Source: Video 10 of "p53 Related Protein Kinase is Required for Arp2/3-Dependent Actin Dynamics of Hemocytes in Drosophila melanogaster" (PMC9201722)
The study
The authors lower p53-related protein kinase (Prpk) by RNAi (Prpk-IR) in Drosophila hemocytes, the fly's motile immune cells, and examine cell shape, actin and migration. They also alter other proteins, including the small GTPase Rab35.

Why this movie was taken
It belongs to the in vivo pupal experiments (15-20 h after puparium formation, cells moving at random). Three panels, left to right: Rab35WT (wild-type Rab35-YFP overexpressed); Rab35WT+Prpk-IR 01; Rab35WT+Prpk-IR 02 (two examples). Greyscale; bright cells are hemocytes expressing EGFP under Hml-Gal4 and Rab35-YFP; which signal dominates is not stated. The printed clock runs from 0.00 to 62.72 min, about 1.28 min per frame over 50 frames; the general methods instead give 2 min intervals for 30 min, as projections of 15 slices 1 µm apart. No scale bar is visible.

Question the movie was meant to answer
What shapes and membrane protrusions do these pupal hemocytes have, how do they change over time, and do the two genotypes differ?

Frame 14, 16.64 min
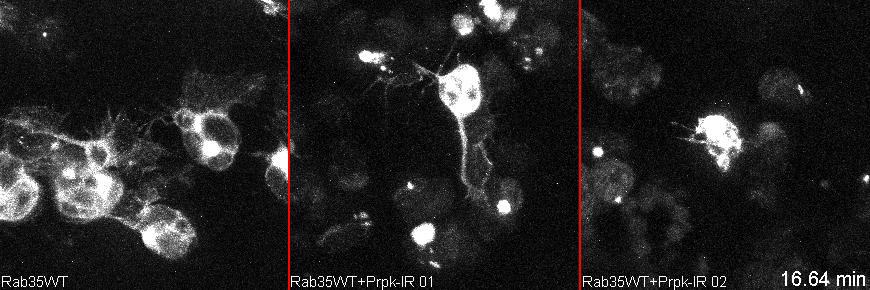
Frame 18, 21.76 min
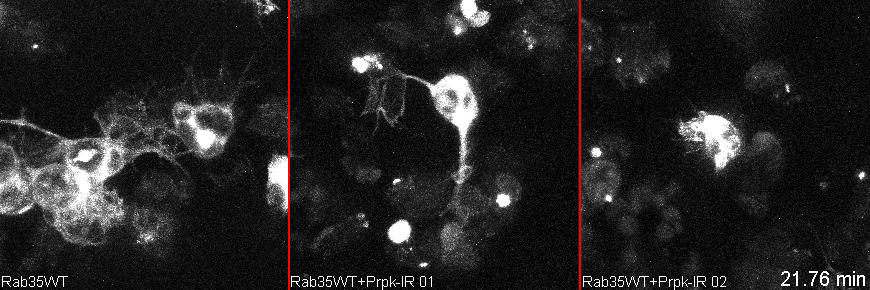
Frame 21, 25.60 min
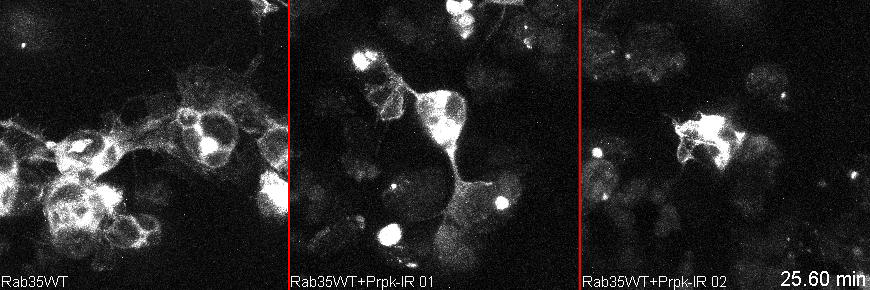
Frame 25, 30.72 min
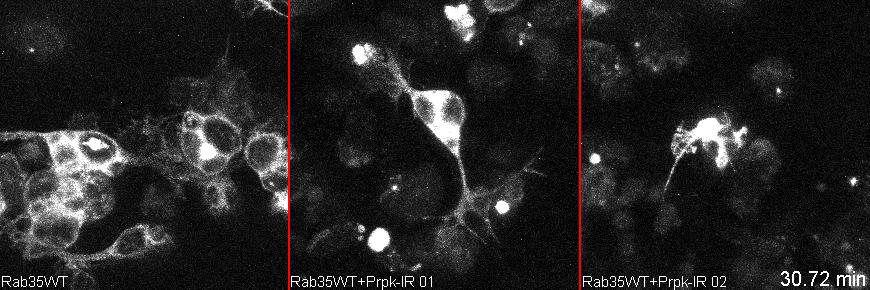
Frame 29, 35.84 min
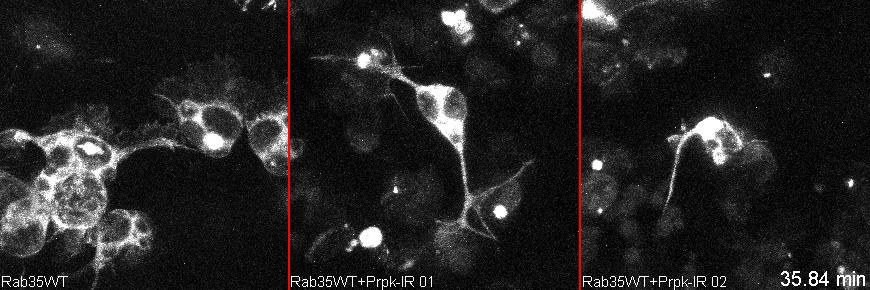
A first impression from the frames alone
A sheet closes into a bright-edged loop that shrinks toward the body as the body's dark compartment enlarges. Seen: the webbed fan (19-22 min) becomes a bright-edged frame, then a smaller loop (24-27 min), then a tiny ring against the body (about 28 min), and is gone by about 29-31 min. Over the same period (24-28 min) a large dark compartment becomes distinct in the body. Inference: the loop may be a ruffle or cup that closes and delivers fluid and membrane inward, as in macropinocytosis, rather than a failed lamella. Rab35 is known to act in membrane recycling, so this could be where extra membrane is returned. A sheet simply folding and a body turning in depth would look similar.

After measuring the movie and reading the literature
Membrane sheet folds to a ring and collapses
In one fly immune cell a thin membrane sheet shrinks to a bright-edged ring and disappears beside the cell body, but most of the growth of the dark spaces inside the cell happened while the ring was still outside, so the ring did not visibly fill them.

No test of uptake is possible here: the file is a single-channel projection at 1.28 min per frame, with no fluid tracer. What follows concerns one ring in one cell.

The ring is real. A hemocyte with extra Rab35 and lowered Prpk spreads a faint ribbed sheet below its upper arm at about 18-23 min. The sheet gathers, becomes a closed bright-edged ring at 26.9 min, moves toward the body, is a thin lens at 29.4 min and is gone at 30.7 min. It stands far above noise, and its interior stays brighter than background, as if membrane still spans it.

The proposed meaning was that the ring closes like a drinking cup and fills a dark compartment. There are two compartments, and most of their growth comes first: total dark area rises from 341 px at frame 19 to 900 at frame 22, while the ring is still outside. The half of the body nearest the ring then stays level (351-387 px, frames 22-28), and the compartment that opens first lies on the far side. One measurement goes the other way: with a stricter darkness threshold, the total continues from 452 px at frame 22 to 646 at frame 28. Similar rises occur later with no ring entering, so this does not single out delivery. Smaller dark spots were present much earlier, partly masked by saturation. I infer that a change of posture or shape exposed or enlarged them. No new vesicle is seen where the ring was lost.

Two looser sheets also collapse in this movie, on the lower arm of the same cell and in the second example cell, but neither gives a stable closed ring by measurement. By contrast, one Rab35WT cell shows a pocket that becomes a persistent round dark compartment, so an uptake-like event could have been noticed.

The best reading is a lamella that retracts and folds, about 75%. A small hidden vesicle remains possible. The nearest known case is macrophage ruffles that look closed and then sink back when PI3K is blocked; RAB35 also drives ring ruffles and fluid uptake in mouse fibroblasts. The paper outlines this sheet as a lamellipodium at 20 min in Fig S7, but its panels skip the ring. Other movies showed no match in a coarse look, and Video 9 was not opened. Whether genotype matters is untested. Dextran with rapid z-stacks would settle the rest.

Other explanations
1. Macropinocytic cup that fills the large compartments (first reader's inference): about 5%. For: closed ring moving to the body; compartments appear in the same minutes; continued rise at threshold 130 (452 px at frame 22 to 646 at 28). Against: most growth at frames 20-22 while the ring is outside; right compartment is on the far side; ring-side half level after frame 22. The reader's refutation condition is met in part: enlargement begins before the ring is complete, but the sheet had already started to gather.
2. Macropinocytic cup giving a small vesicle, hidden or missed: about 14%. For: closed ring; RAB35 drives circular ruffles and dextran uptake in mouse fibroblasts (PMC5902610). Against: none seen at the entry side. An uptake-like change can be seen in this movie: in the Rab35WT panel a pocket under the lamella at frame 37 becomes a round dark compartment by frames 40-42 (centre 25-31, ring 99-111), still visible at frames 43-46. That is 1 event and itself not proven uptake.
3. Phagocytic cup around unlabelled debris: about 5%. For: bright bodies near the arm tip. Against: no bright cargo in the ring, no new phagosome seen.
4. Projection, focus or display artefact: about 1%. Against: the ring moves coherently through frames 21-24 while nearby bodies stay put.
For the compartments alone, rotation, flattening and true swelling cannot be separated in a projection.

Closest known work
Nearest: PMC8355319 (opened by passages). With PI3K inhibited, macrophage ruffles appear to close, then shrink back without leaving an organelle. Same: closed-looking ruffle that disappears with no lasting vesicle. Differs: cultured mouse macrophages, drug, true 3D. Left as new: only one example in a living pupal fly hemocyte with Rab35 raised and Prpk lowered.
PMC5902610 (opened by passages): RAB35 is needed and sufficient for circular dorsal ruffles and raises dextran uptake. Differs: mouse fibroblasts, dorsal rings on a flat cell, uptake measured; here a peripheral sheet and no tracer.
PMC8714073 and PMC10560556 (opened by passages): lamellipodia, and phagocytic cups at wounds, of pupal blood cells; passages returned describe no ring collapse.
PMC5962816 (abstract only): dextran imaging of macropinocytosis in Drosophila embryos, the missing test.
PMC9201722 (source).

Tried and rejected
Loop area by hole finding depends on threshold: used only for presence or absence. The same test on the other two sheet collapses was patchy: lower arm closed at frames 13-14 and 16 only; IR 02 small holes at frames 20-28 and none from 29, so they do not count as clean rings. A strict plateau of compartment area was my first claim; it holds at 185 but not at 130, so it was narrowed. First body segmentation leaked into the ring at frames 22-23 and lost compartments at 26 and 29; replaced by a check. Summed body fluorescence is clipped and not used. Local sheet signal peaks at frames 21-22 and falls at 23 while the ring is still present, but the mask changes as the body moves, so it does not test membrane conservation. Matching the two Prpk-IR panels to opened movies failed (best r 0.36-0.78 at implausibly small scales). Tracking of the Rab35WT vacuole drifted after frame 43. Searches for Rab35 in fly hemocyte uptake and lamella folding found nothing closer.

